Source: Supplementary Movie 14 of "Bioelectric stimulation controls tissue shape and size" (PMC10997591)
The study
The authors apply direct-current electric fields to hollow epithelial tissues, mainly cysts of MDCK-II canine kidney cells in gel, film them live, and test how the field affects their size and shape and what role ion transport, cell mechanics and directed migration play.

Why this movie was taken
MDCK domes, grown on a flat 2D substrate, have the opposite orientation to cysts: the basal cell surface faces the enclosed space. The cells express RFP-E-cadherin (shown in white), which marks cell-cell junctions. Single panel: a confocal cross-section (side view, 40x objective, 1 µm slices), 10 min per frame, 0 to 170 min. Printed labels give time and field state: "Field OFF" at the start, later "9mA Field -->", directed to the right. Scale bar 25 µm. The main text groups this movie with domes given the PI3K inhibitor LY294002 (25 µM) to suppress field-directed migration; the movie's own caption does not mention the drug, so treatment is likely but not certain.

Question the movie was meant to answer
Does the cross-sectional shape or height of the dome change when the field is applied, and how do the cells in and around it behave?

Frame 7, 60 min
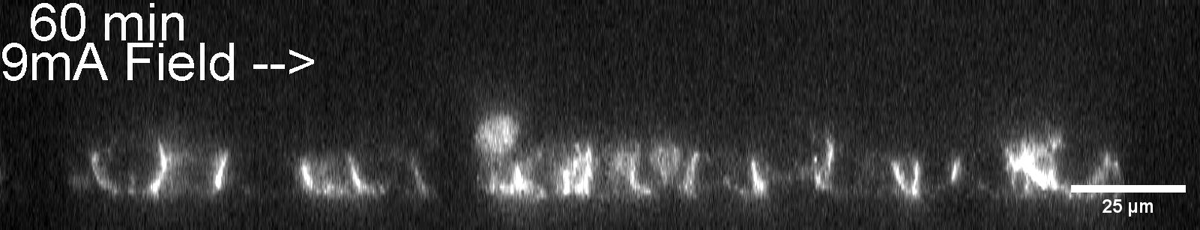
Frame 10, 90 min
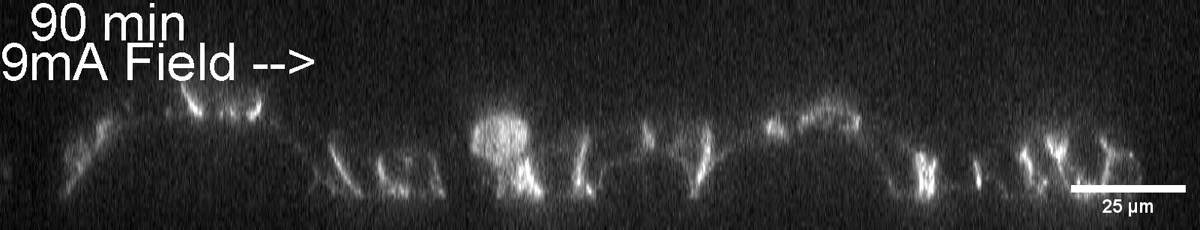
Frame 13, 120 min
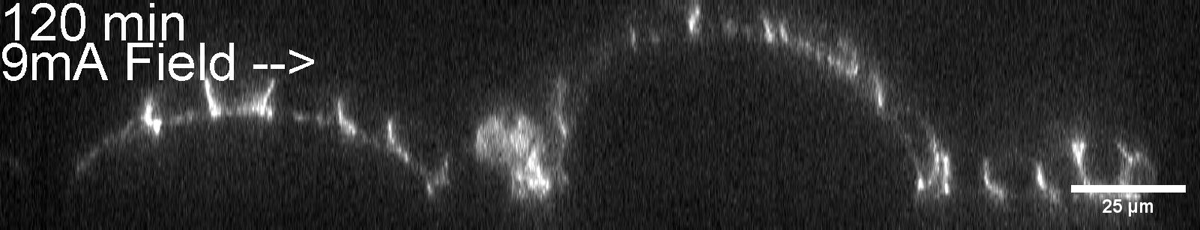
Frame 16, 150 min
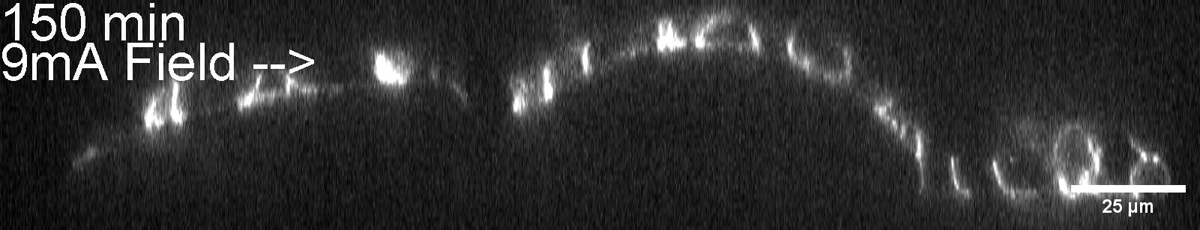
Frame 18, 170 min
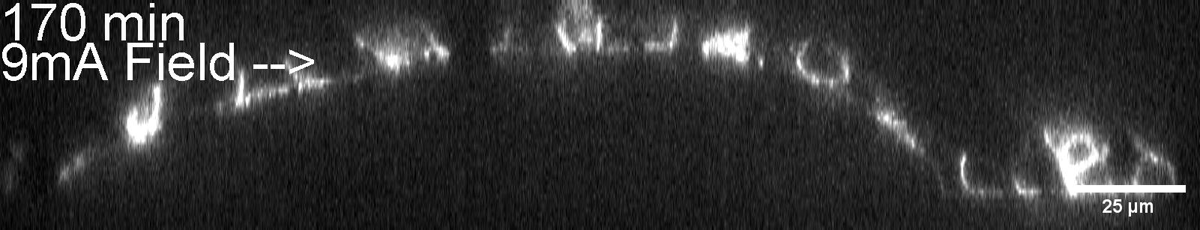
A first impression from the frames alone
The taller, more curved dome appears to drain into the flatter one before the dividing legs visibly lift. Seen: the right dome peaks near 38 µm at 130 min and loses section area by 140 min, while the left gains about as much, although both legs still reach the substrate in this slice at 140 min. From the 120 min widths and heights, circular-cap geometry gives radii near 39 µm (right) and 51 µm (left). Established: for similar tension, Laplace's law gives the more curved cap the higher pressure. Inference: fluid may pass through an out-of-plane or subcellular channel under the strip, from high to low pressure, as between two connected bubbles. Such early leakage could also help peel the strip.

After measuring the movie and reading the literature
Tall dome sags as its neighbour fills
In one pair of fluid-filled blisters of kidney cells, the taller one sags by about 3 to 4 µm in a single 10-minute step while the flatter one fills faster, just before they visibly merge; one cross-section cannot show that fluid passed between them.

The tests that would settle this, both full volumes or dye passing between cavities, cannot be run on a single cross-section, and the checks that could be run weaken the claim. It rests on one dome pair, one 10-minute step and one slice.

MDCK domes are blisters: cells pump ions and water beneath themselves and lift off the plastic. Here two domes inflate after the field comes on and then fuse. The question was whether the taller right dome drains into the flatter left one before the strip between them lifts.

What is seen: from 130 to 140 min the right crown drops from 38 to 34 µm and its section from 2433 to 2305 µm². The left dome, which had gained about 60-70 µm² per frame, gains about 230. With tracing error the right change is -111±65 and the left +223±70. Both legs still reach the substrate in this slice, about 10 µm apart; ten minutes later the strip is lifted.

What speaks against drainage: from 120 to 140 min the right dome grew by 126±64 µm², so its loss depends on the 130 min frame alone. A volume proxy shows no loss. The base widened nearly 6 µm at constant arc length, which by itself predicts half or more of the crown's drop. The roof pattern matches from 130 to 140 min but not from 120 to 140, so drift in depth is not excluded. Even from 140 to 150 min, when the cavities visibly open to each other, the method barely resolves transfer. Vertical drift is excluded.

The most economical reading, at about 45%, is that fusion had already begun outside the slice and the joined cavity was starting to even out. Peeling and flattening without transfer is a close rival at 30%. The radii, 42 and 76 µm at 130 min, give the direction Laplace's law predicts if tensions are equal, but tension, pressure, flow and any channel are untested.

It repeats in 0 of 2 other dome movies, both top views without height. The paper says only that domes inflate or deflate; Supplementary Fig. 19 shows top views and speeds. The nearest known work is a theory of exchange and coalescence between neighbouring basal lumens, which names MDCK domes as an example (PMC8445475). I found no direct measurement of one dome draining into another. What is left as new is at most one unproven instance of a known kind.

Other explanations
1. Rim peeling and flattening without transfer, left filling separately, about 30%. For: base widens at constant arc length, predicting 31-76 µm² and 2.0-2.6 µm of the drop; volume proxy unchanged. Against: does not explain the left dome's faster gain in the same step.
2. Section drift in depth, sample movement or tracing error, about 15%. For: roof pattern at 120 and 140 min does not match above chance and the 120 to 130 match is weak, so the 130 min peak may partly be a different section; loss is 1.7 sd. Against: 130 to 140 roof match is above chance and substrate cells match (r=0.87).
3. Right dome leaks to the medium or re-adheres while left fills independently, about 10%. For: summed area rises only 125±89 µm² in this step against 294±80 before and 390±114 after. Against: the fused section keeps growing, 4046 to 4425 µm²; re-adhesion contradicts the wider base.

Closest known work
PMC8445475 (opened; passages), nearest: theory of two basolateral lumens joined by a thin bridge; Laplace pressure drives fluid from small to large, pumping can reverse the flow or make lumens coalesce, and MDCK domes are named as an example of basal lumens. Same: exchange through a thin basal gap, then coalescence. Differs: theory only; here the larger, more curved dome would be the donor.
PMC12238380 (opened; keyword passages): lumen fusion and Young-Laplace balance in cysts and other organoids; not substrate domes.
PMC10690596 (opened): domes obey Laplace's law (citing Latorre 2018); no match for merging.
PMC6934680 (opened): pressure in single MDCK domes, order 100-300 Pa; no exchange between domes in the passages read.
Left as new: only a possible experimental instance in one pair, with the taller dome as donor, unproven. Searches (open papers only) gave no direct measurement of one dome draining into its neighbour.

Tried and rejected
Net loss tested by skipping the 130 min frame: failed, right grows +126±64 from 120 to 140. Volume proxy: no net loss. Comparison step with open cavities: method barely resolves transfer. Roof pattern as a same-section test: passed for 130-140, weak for 120-130, failed for 120-140. Fixed-column threshold edge: too noisy for single columns; its median crown drop was about 3.9 µm. Earlier fusion at 90-100 min: one frame only. Movie 13 lobe shrinkage as a repeat: a separate dome shrinks too. Dark column at x about 470-505 as a hole: no sustained collapse. Vertical drift: excluded for this step.

